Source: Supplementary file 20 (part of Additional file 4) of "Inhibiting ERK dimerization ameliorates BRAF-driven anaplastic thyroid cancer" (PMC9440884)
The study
The authors treat four human anaplastic thyroid carcinoma cell lines, two with BRAF mutations (8505c, OCUT2) and two with RAS mutations (CAL62, HTH83), with DEL-22379, described as an ERK dimerization inhibitor, or with the MEK inhibitor U0126, and test tumour-related cell behaviours.

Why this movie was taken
It is one condition of a scratch assay. A confluent monolayer was given mitomycin C for 2 h to halt proliferation, scratched, washed, and filmed in medium with 10% serum plus vehicle (DMSO), DEL-22379 (1 or 2.5 µM) or U0126 (10 µM). The file has no label; from file order it is probably CAL62 (K-RAS G12R), most likely with 2.5 µM DEL-22379, but line and treatment are not confirmed. Single panel, transmitted light, no fluorescent marker. 25 frames; recordings lasted 20–24 h, but the exact frame interval and scale are not given.

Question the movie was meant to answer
How do the cells bordering the scratch and the cell-free area behave over time in this condition?

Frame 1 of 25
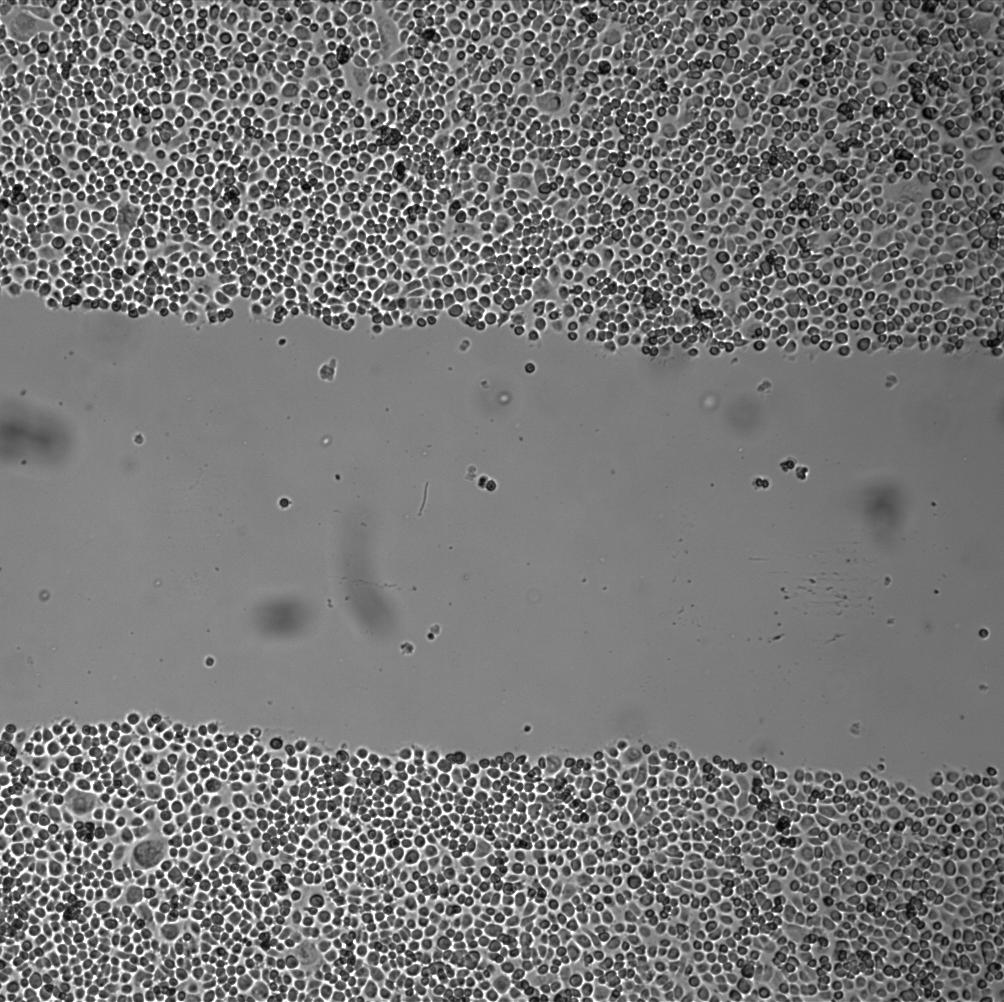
Two sheets of human anaplastic thyroid carcinoma cells now face each other across freshly cleared substrate, and the experiment asks whether their border cells can move into it. In other epithelial and carcinoma sheets, losing neighbours on one side lets edge cells polarise: Rac and Arp2/3-driven actin pushes out lamellipodia, new adhesions grip the substrate, and the cells behind follow. ERK signalling, kept high by mutant RAS or BRAF, often supports this by promoting adhesion turnover and protrusion. DEL-22379 is meant to block ERK dimers, which are thought to serve mainly its cytoplasmic targets, while U0126 stops ERK activation upstream. Because mitomycin C halts proliferation, closure should depend mostly on migration and spreading.

At this moment the cells have not visibly begun to respond. Those at both margins are compact and rounded, with no broad lamellipodia, and the margins remain nearly straight, as the scratch left them. Behind them the sheets are densely packed, with a few much larger, flattened cells, possibly the polyploid giant cells common in this cancer. Dark, rounded clumps on the sheets are probably loosely attached or dying cells. The gap holds only scattered cells and fragments, likely scratch remnants, so nearly all cells that could close it must come from the margins.

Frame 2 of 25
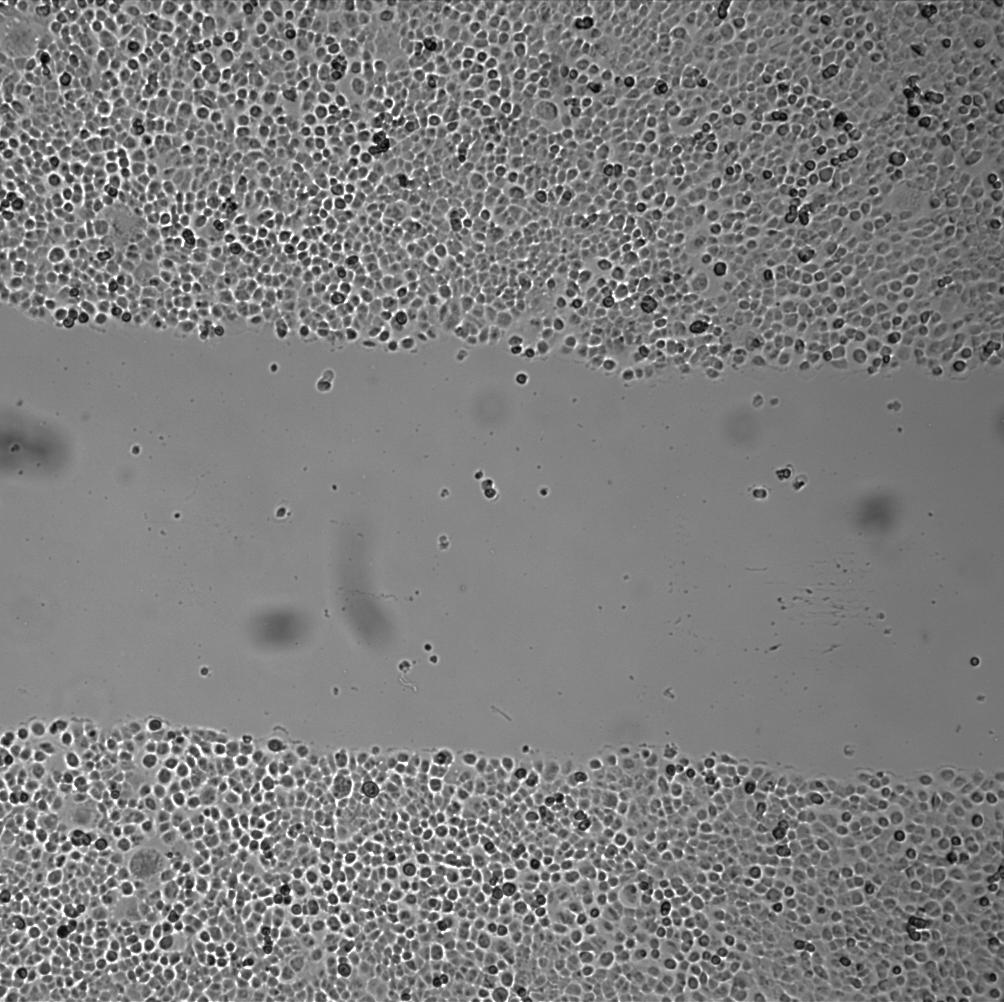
The cells are respreading across both sheets, and the margins have begun a small advance. Many cells that were rounded and thick-edged are now flatter and polygonal, pressed against their neighbours. A focus change may exaggerate this, but marks on the bare substrate stay sharp. Because flattening reaches far behind the wound, it probably reflects recovery from the washing, medium change and scratching, with integrin adhesions and cortical actin relaxing the cells back onto the substrate, rather than a response specific to the free edge.

At the margins, cells show thin, faint skirts that are probably early lamellipodia. Relative to the remnants in the gap, both fronts have moved inward by roughly one cell diameter or less. They remain fairly even, with no leader cells or breakaway migrants, so spreading alone could explain the gain. Dark, round cells still sit on the sheets, and most remnants in the gap remain rounded and unspread. Drug action cannot be judged yet.

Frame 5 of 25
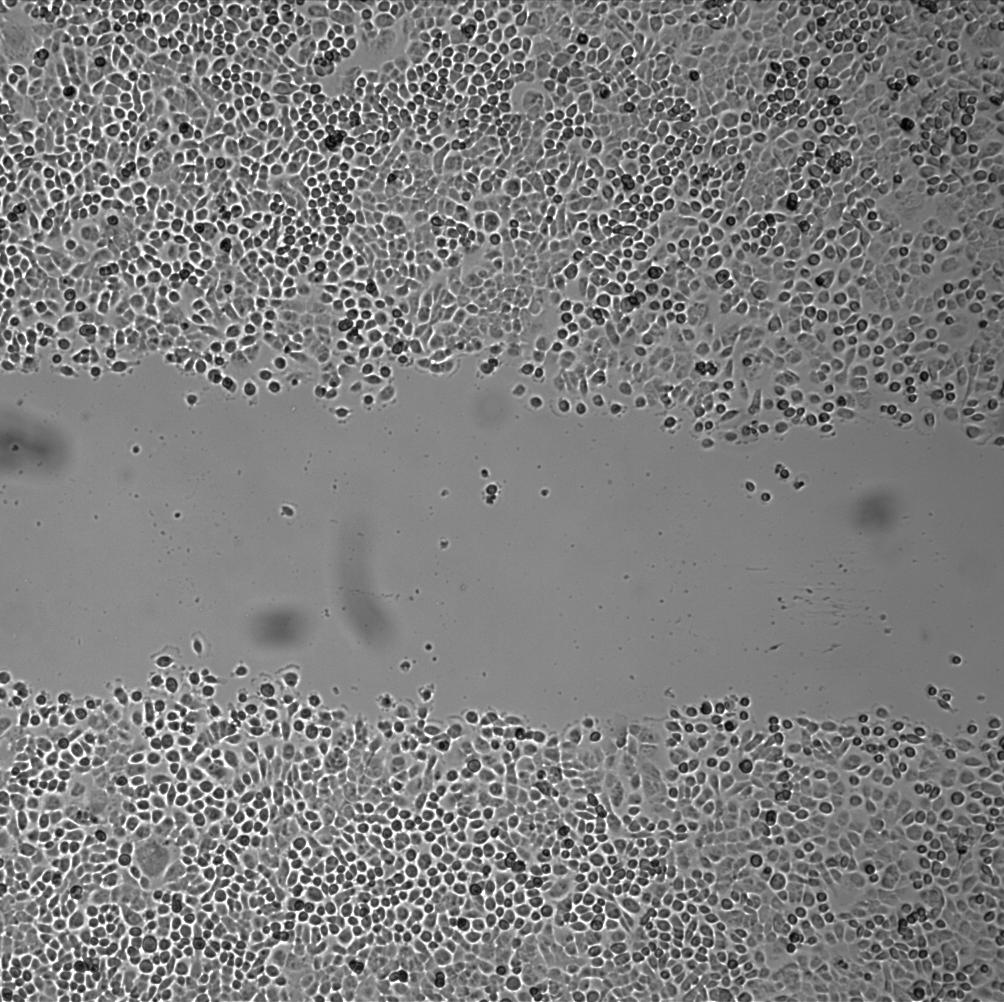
The border cells have shifted from spreading to real migration: both fronts have advanced about two to four cell diameters past fixed marks on the substrate, narrowing the gap by nearly 30%. The fronts sped up across the interval, with about half of the gain falling in its last third, so the cells probably needed time to polarise and build traction. Spreading alone no longer explains the advance, and mitomycin C makes division an unlikely source.

The fronts are now ragged. Small groups and single cells have moved ahead, several behind a faint, ruffled fan that is probably a lamellipodium; some are spindle-shaped and one trails a thin tail. Such loosening suggests weak cell–cell adhesion, common in this dedifferentiated cancer. Behind the fronts, cells have changed neighbours, and some stretch toward the gap, consistent with crowded cells moving into freed space.

Many cells look rounded again beside flat patches, so the earlier flattening was not lasting or was partly a focus effect. Whatever the treatment, it has not blocked motility; any slowing needs a control.

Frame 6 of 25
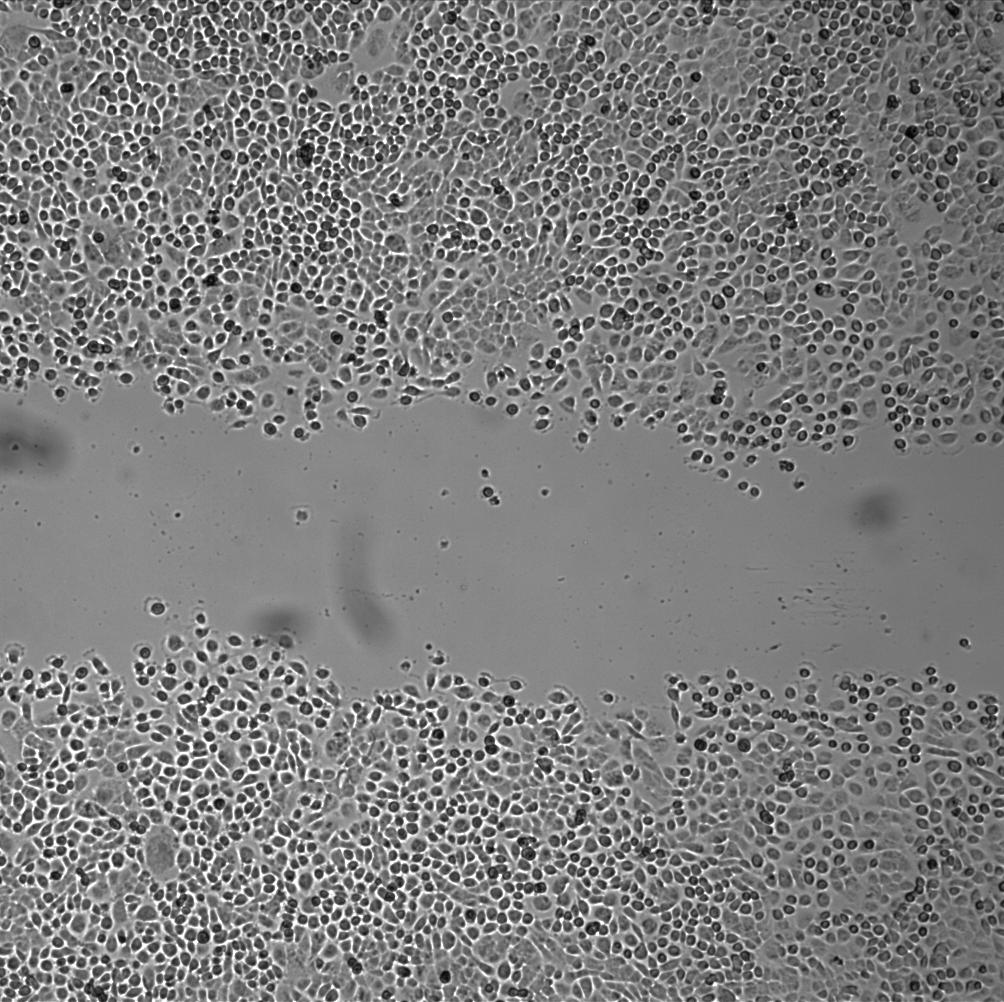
The border cells keep migrating into the gap, and quickly: in this single interval both fronts gain roughly one to three cell diameters past the fixed substrate marks, narrowing the remaining gap by about a fifth. Motility is holding its pace, so whatever ERK or MEK inhibition is present, actin protrusion and adhesion turnover still work well enough to move cells.

Many leading cells keep compact, rounded bodies, but several push a thin, ruffled fan ahead of them, up to about a cell diameter wide, while a few are spindle-shaped. They probably crawl on these lamellipodia while the cell body stays thick and weakly spread. Leaders change from place to place, and spaces open between cells just behind the edge, so this looks like loosely coordinated streaming rather than a taut sheet being pulled.

The upper front has nearly reached the off-centre cluster of isolated cells, which have themselves moved little, while a second small cluster nearer the middle of the wound is still several cell diameters ahead. Deeper in, the giant flattened cells shift only slightly as smaller cells rearrange around them.

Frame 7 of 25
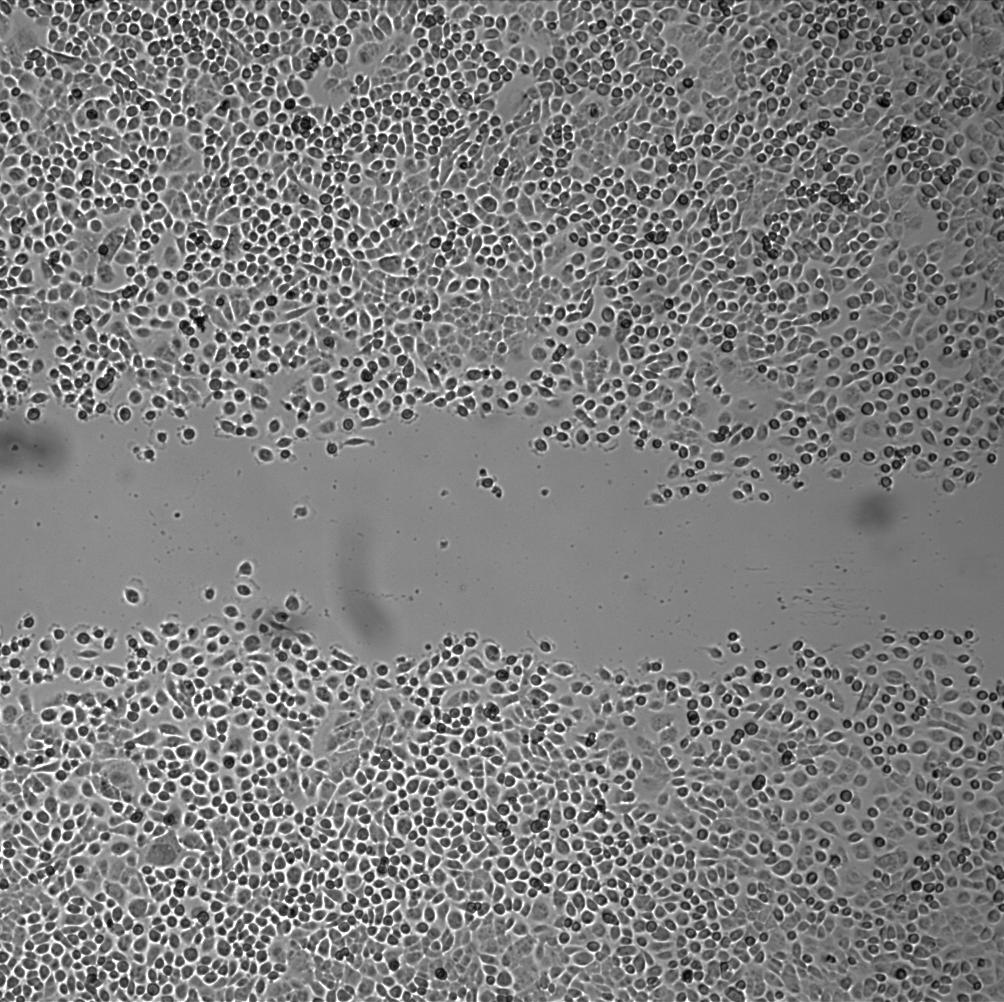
The border cells keep migrating at roughly the same pace, and the fronts are dispersing. Past fixed substrate marks, most stretches gain about one to three cell diameters, with a strong advance where the lower front had lagged, narrowing the remaining gap by roughly a quarter.

Several compact cells have detached ahead of the lower front, with bare substrate around them and, in some, a thin fan in front. They can evidently generate traction without being pulled or pushed by neighbours. At least one seems to have moved partly sideways, so free space biases direction without dictating it. This strengthens the case for individual streaming with weak cell–cell adhesion.

Spaces between cells now extend farther behind both margins, and giant flattened cells are more exposed as smaller cells leave them. The sheets are probably thinning as they supply the gap, as expected if proliferation is blocked. The upper front has taken in the off-centre cluster it was approaching, while the small central cluster remains nearly still, still several cell diameters ahead.

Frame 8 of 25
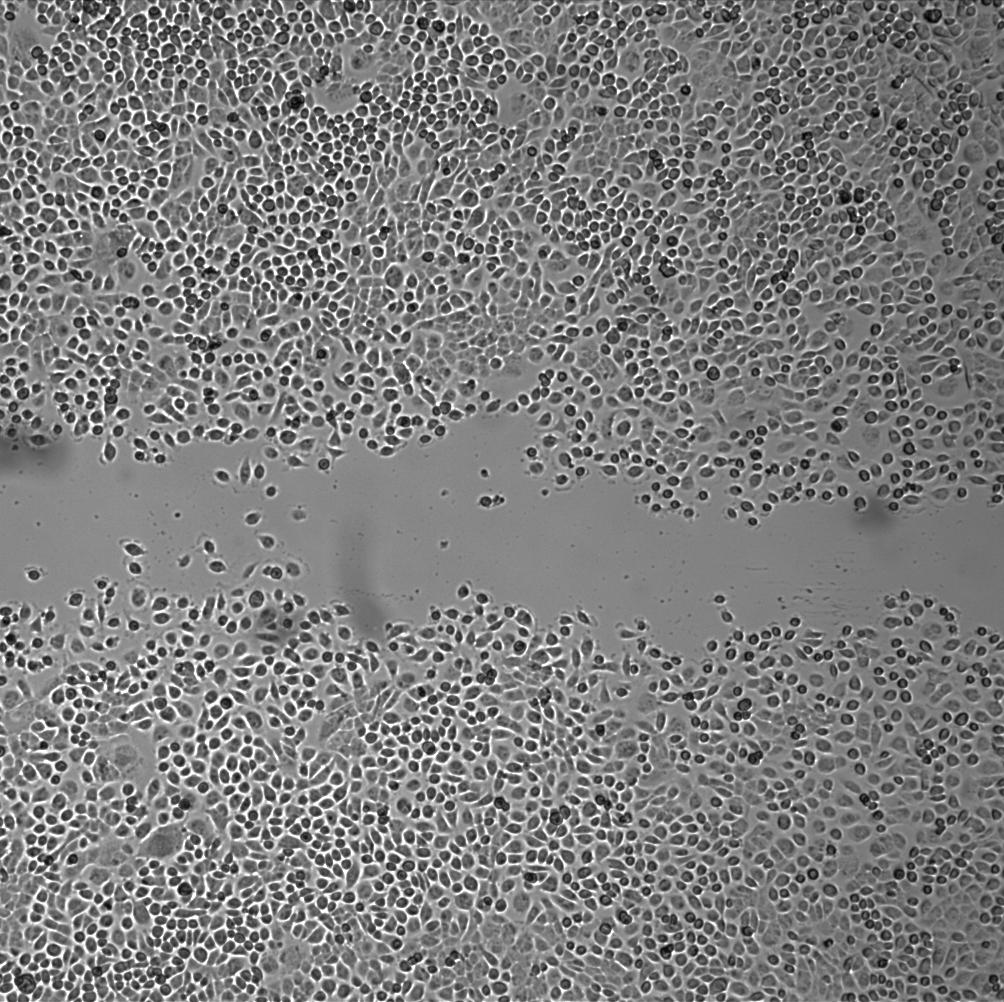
The fastest cells from the two sheets have now almost met. Where detached cells were already crossing, lone cells from both fronts are separated by only about two cell diameters of bare substrate. One mid-gap cell could have come from either side. The main fronts have advanced roughly one to three cell diameters along most stretches, removing about a third of the remaining gap, so migration shows no clear slowing.

Several detached cells that were compact and round are now teardrop- or spindle-shaped, many aligned across the gap. This suggests they have polarised, with protrusion at one end and a contractile rear, probably through Rac- and Rho-driven actomyosin, without needing neighbours. Others still carry a ruffled fan in front of a compact body, so both shapes migrate.

The upper front barely moves in one bay, where a broad, flattened cell appears to form the margin. Such cells are probably more strongly adherent and slower, so the mix of cells at the edge, not just drug exposure, may shape local closure.

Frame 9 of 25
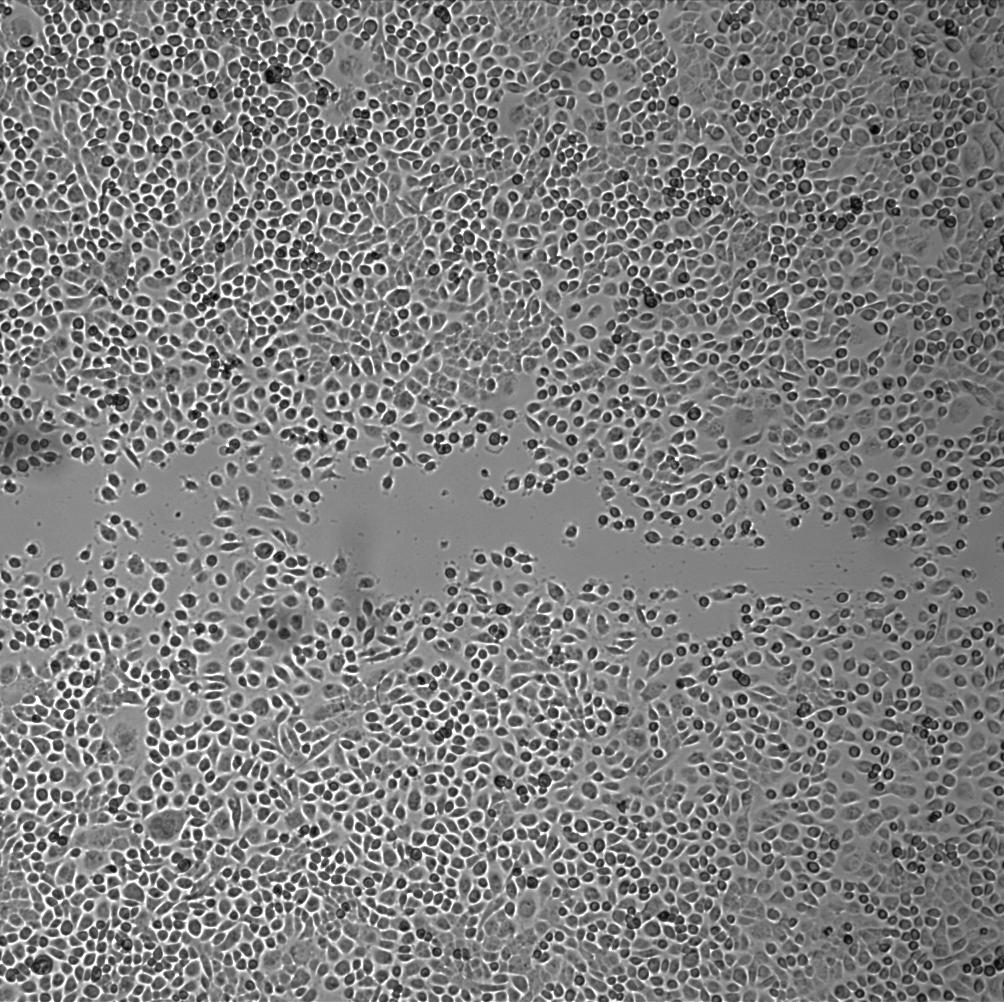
The two sheets have begun to join. Where lone cells were almost meeting, a loose stream of compact and spindle-shaped cells now spans the gap, and a sparser crossing has formed beside it; near the far end of the wound, cells from both sides are also close. Bare substrate remains between most bridging cells, so this is mixing of individuals rather than two edges sealing. Whether they slow or turn on contact, as in contact inhibition of locomotion, cannot be judged yet.

Elsewhere both fronts gain about one to three cell diameters, so motility persists. In the bay bordered by the broad, flattened cell, compact cells have streamed past while it barely moved. This qualifies my earlier note: such cells delay closure only briefly, probably because weakly attached neighbours can bypass them. The upper front has now reached the central cluster, which remains almost immobile, perhaps because those cells are damaged or poorly attached.

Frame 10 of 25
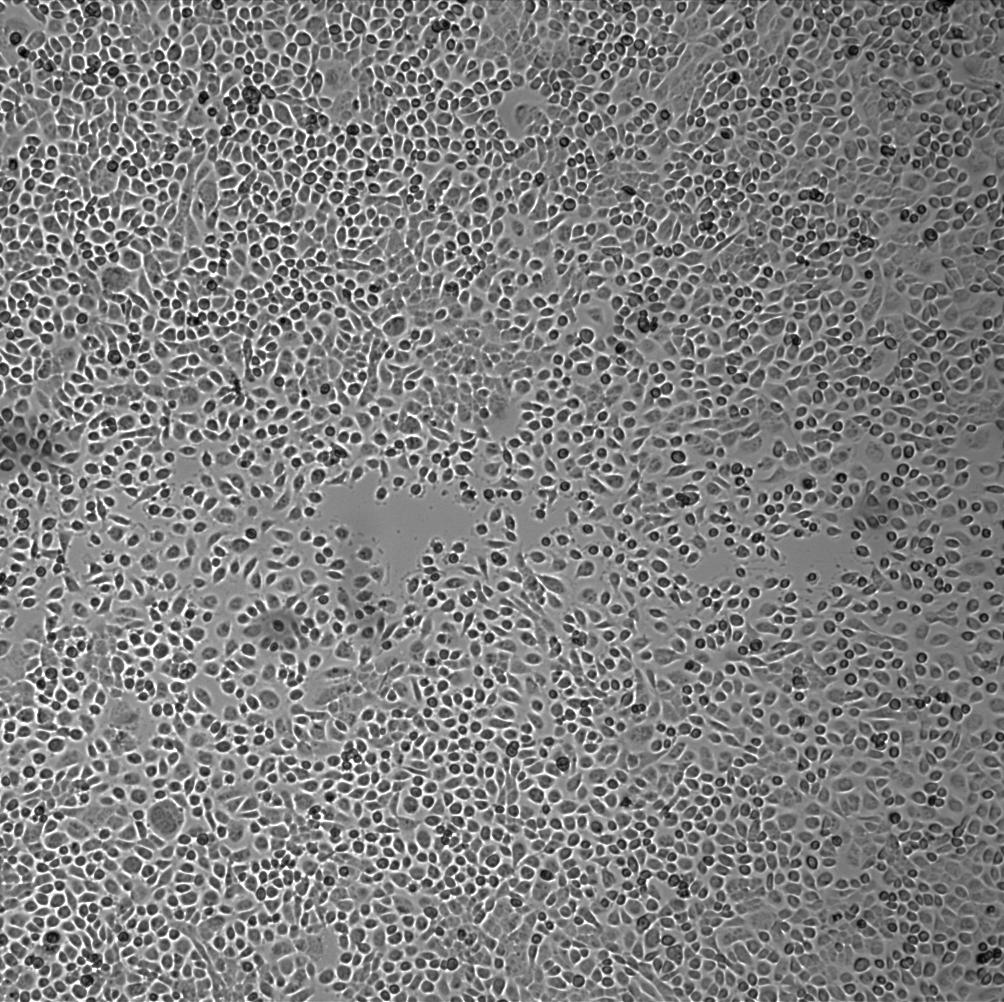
The two populations have now joined along most of the wound. Loose streams of cells occupy the former crossings and nearly the whole stretch on one side of them, reducing the open substrate to two main pockets. The continuous bare area has fallen by more than four-fifths, but the margins around the central pocket gained only about one to two cell diameters. The cells therefore need not have sped up: converging streams remove open area quickly even at a steady speed.

Cells in the joined zone remain well spaced, many spindle- or teardrop-shaped, with no continuous seam where the sheets met. This fits individuals intermingling with weak cell–cell adhesion. Contact has not visibly packed them into an epithelial-like layer, though their responses to individual collisions cannot be followed.

The broad, flattened cell near the old bay has itself moved forward by a cell diameter or so, so these cells are slow rather than anchored. Deep in the lower sheet, a giant cell that lay flat early in the recording, then drew in over the last few frames, has now rounded up. It has probably lost adhesion or tried to enter mitosis; shape alone cannot decide. Motility clearly persists under this treatment, whichever it is.

